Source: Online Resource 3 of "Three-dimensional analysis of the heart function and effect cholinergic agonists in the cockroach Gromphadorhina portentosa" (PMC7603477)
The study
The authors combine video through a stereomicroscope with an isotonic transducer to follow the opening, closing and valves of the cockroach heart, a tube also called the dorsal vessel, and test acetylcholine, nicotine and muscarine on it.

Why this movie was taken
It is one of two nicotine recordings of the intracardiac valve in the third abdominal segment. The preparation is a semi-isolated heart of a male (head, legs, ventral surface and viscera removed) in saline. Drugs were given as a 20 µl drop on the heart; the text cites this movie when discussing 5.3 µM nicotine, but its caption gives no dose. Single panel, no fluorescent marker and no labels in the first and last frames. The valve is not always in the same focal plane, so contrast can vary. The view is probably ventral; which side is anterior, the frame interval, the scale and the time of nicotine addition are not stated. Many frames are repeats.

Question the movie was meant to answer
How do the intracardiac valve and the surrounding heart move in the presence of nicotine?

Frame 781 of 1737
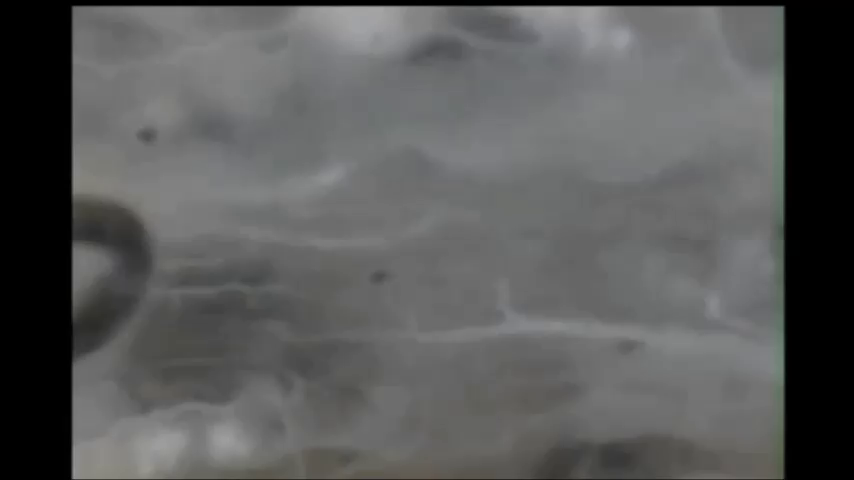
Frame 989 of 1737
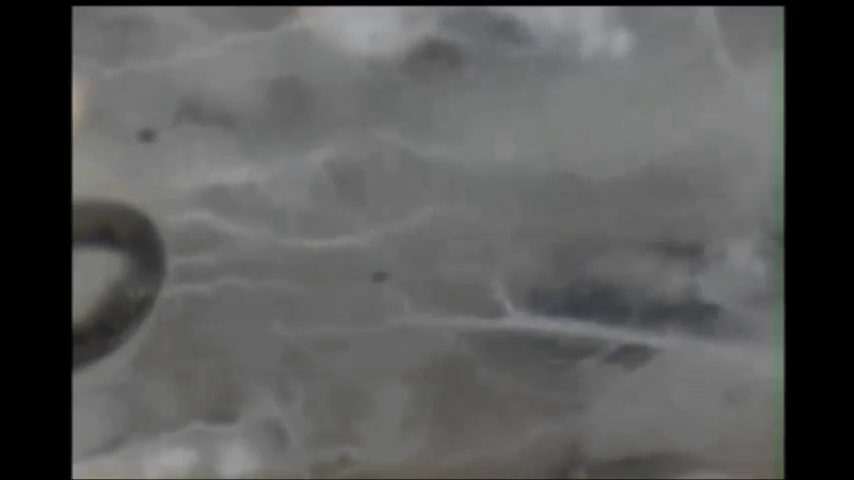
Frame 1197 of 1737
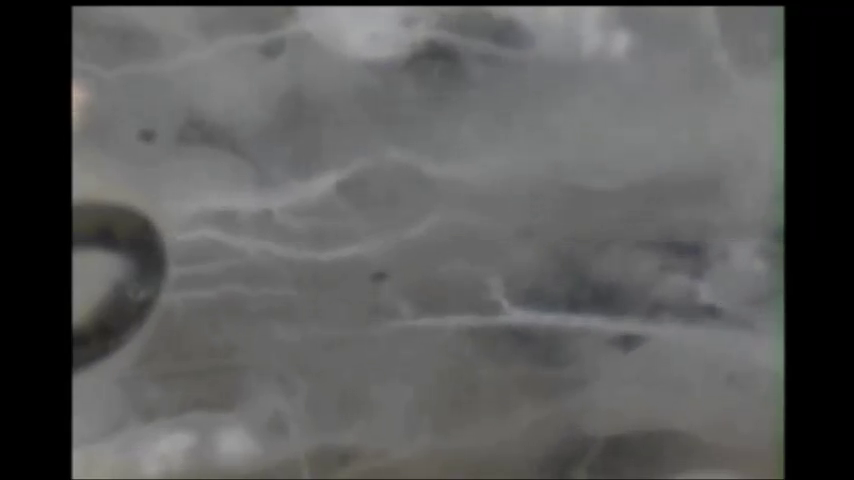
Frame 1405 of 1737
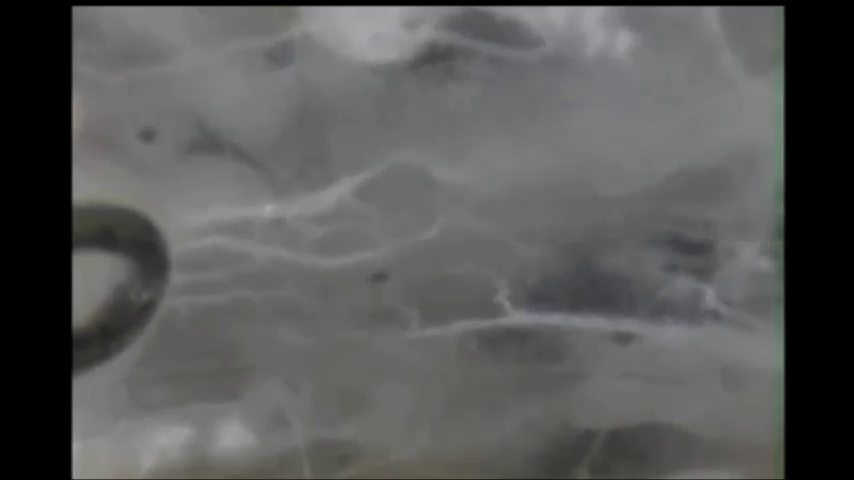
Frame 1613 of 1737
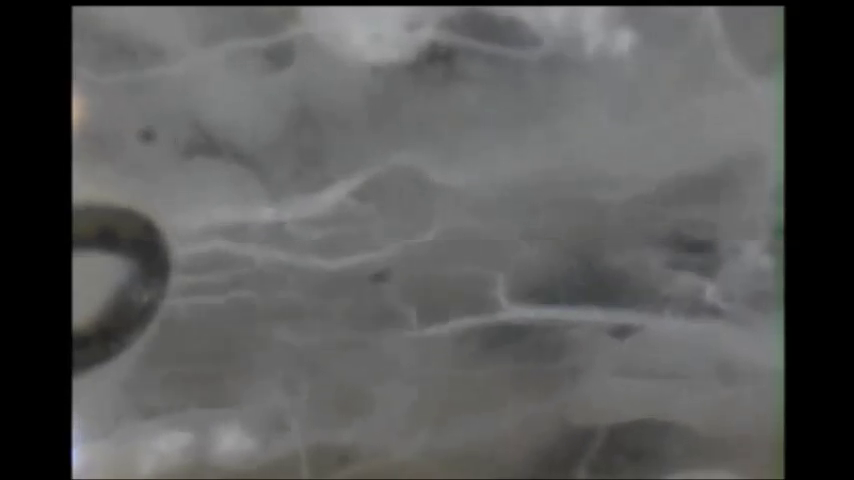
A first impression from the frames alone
Valve closure fails and recovers out of step with beat rate, so speed alone does not explain the failure. Seen/measured in the notes: the shut phase shrinks from about 12 frames through 9, 6 and 3 to none while the beat interval shortens only from about 24 to 22-23 frames. Full closure then returns near 1681 and 1723, when the interval is about 20.5 frames, shorter than when closure was lost. The time lost from the shut phase (about 9-12 frames) far exceeds the shortening of the beat, so the pocket stays open longer per beat even as the heart speeds up. Inference: nicotine affects contraction depth or wall tension separately from pacemaking, for example through different targets, or depth adapts while rate stays raised. This sharpens the summary, which left open whether less time per beat could be the cause. Caution: the recovered closures are the strong beats of an alternating pattern, so they may benefit from a preceding weak beat.

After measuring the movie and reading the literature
Under nicotine, valve travel and heart rate separate
In one cockroach heart filmed after nicotine, the internal valve stopped making its full swing before most of the speeding-up of the beat, failed on 39 beats in a row, and then swung fully once and partly once while the heart was still fast, so a faster beat alone is a poor explanation, but whether nicotine or the handling of the heart caused it was not tested.

What could not be tested comes first. There is no saline-drop movie, no nicotinic blocker and no pacing, so I cannot say that nicotine caused what is seen, or by what route. The sequence rests on one heart.

The cockroach heart holds a flap valve that swings across its segment on each beat. Here the swing is seen as a dark pocket that clears while a dark area on the other side appears. The first reader called clearing 'closure'; I call it full valve travel, since sealing of the lumen is not visible and the paper describes a flipping valve.

Before the drug the pocket clears on 17 of 17 beats, for about 11 of 26 frames. After the drop the clear phase shrinks from about 10 to 3 frames and is last seen at 880. The interval is then about 24 frames: 2 shorter than before, but with most of the shortening still to come. It reaches 22 by frame 1000 and 19.5 by 1200, while travel stays at one low level; 0 of 39 beats clear the pocket. Travel deepens from about 1340, alternates after 1536, and clears the pocket partly at 1681 and fully at 1723, 2 of the last 3 measured beats. I found no cut, loop or contrast fade.

Rate alone therefore explains this poorly. In the other nicotine movie travel is smaller on 11 of 11 beats than on 7 of 7 before, at an interval of about 55 to 56 frames. Another heart, untreated, sweeps fully on 19 of 20 beats at 21 frames, if frame rates match.

Several measurements pull the other way. Under acetylcholine, rate and travel change together. Three of five signals show slight slowing at recovery. Wall movement falls as the valve fails, but later rises without restoring travel, so weaker wall contraction is not a sufficient account. The drop displaced tissue and lever, which were settling as travel was lost, and lever and fluid shifted again near its return. The strong-beat-after-long-pause idea depends on which timing signal is used.

The paper reports restricted valve oscillation under nicotine and plots rate and opening separately; its pooled slowing at 5.3 µM differs from this clip's acceleration. In fly hearts nicotine raises rate without a significant change in calcium amplitude. What remains new is the order of events in this one heart: a new case of a known kind.

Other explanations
1) Shorter beat leaves too little time. Against: most acceleration follows the loss; no depth-interval relation over the whole run; OR4 unchanged interval; OR2 full sweeps at 21 frames. For: 2 frames of shortening precede the loss, slight slowing at recovery in 3 of 5 signals, and under ACh travel falls (119 to 51 px) as interval falls (21.0 to about 16). About 12%.
2) Mechanical effect of the drop, fluid level or lever load. For: field and lever are displaced up to ~10 half-pixels around 745-770 and relax by ~900, just as closure is lost; a glint appears from ~1516 and the lever moves ~2.5 half-pixels from ~1640 to 1732, when full travel returns. Against: travel stays lost for ~790 frames after settling; deepening begins at ~1340, before either; OR4 shows reduced travel without a filmed disturbance. Not excluded: about 30%, and about 45% for the last two shut beats alone.
3) Alternating strong and weak beats. Alternation of depth is seen. Preceding interval against depth (n=9): whole-field -0.93 to -0.95, branch x -0.18, lever +0.02, pocket +0.52, branch y +0.74. The signs conflict, so a long-pause rule is not established. It cannot explain the loss.
4) Editing, focus or contrast artefact: none found. Under 5%.
5) Washout, dilution or adaptation of nicotine at recovery: compatible with the main explanation, and not separable from rival 2.

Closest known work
Nearest: PMC7603477 (source, opened): same movie; restricted valve oscillation under nicotine, with rate and opening plotted separately. What is left as new is the order of events within one heart (travel lost before most of the acceleration, 0 of 39 beats shut, late return with alternation).
PMC7903996 (opened): nicotine raises heart rate in a semi-intact fly heart without a significant change in calcium-transient amplitude (a tendency to fall); smoke raises rate and lowers amplitude. Same: rate and strength respond separately. Differs: calcium, not valve; fly; no failure and return.
PMC11925464 (opened): damaged valve cells reduce pumping in Drosophila although heart rate is normal in most lines. Differs: genetic, not an acute drug.
PMC11213956 (search abstract only): chlorantraniliprole alters contraction of semi-isolated bee hearts; a different target.

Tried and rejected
Looped or spliced footage (none found). Contrast fade (pocket maximum preserved). Depth set by preceding interval over the whole run (no relation). A long-pause/strong-beat rule late in the movie (sign depends on timing signal). Wall movement as predictor of depth: rho -0.41 overall, none within plateau (0.03) or late phase (-0.17). First tracking script failed and was replaced. OR1 timing gave ~20-frame beats but no valve measure. ACh part of OR2: travel and interval fall together over 50 beat intervals, so it cannot separate them and does not support a general dissociation. Six literature searches found no beat-by-beat study of an insect valve under a nicotinic drug, nor insect-heart alternation; the search covers open papers only.

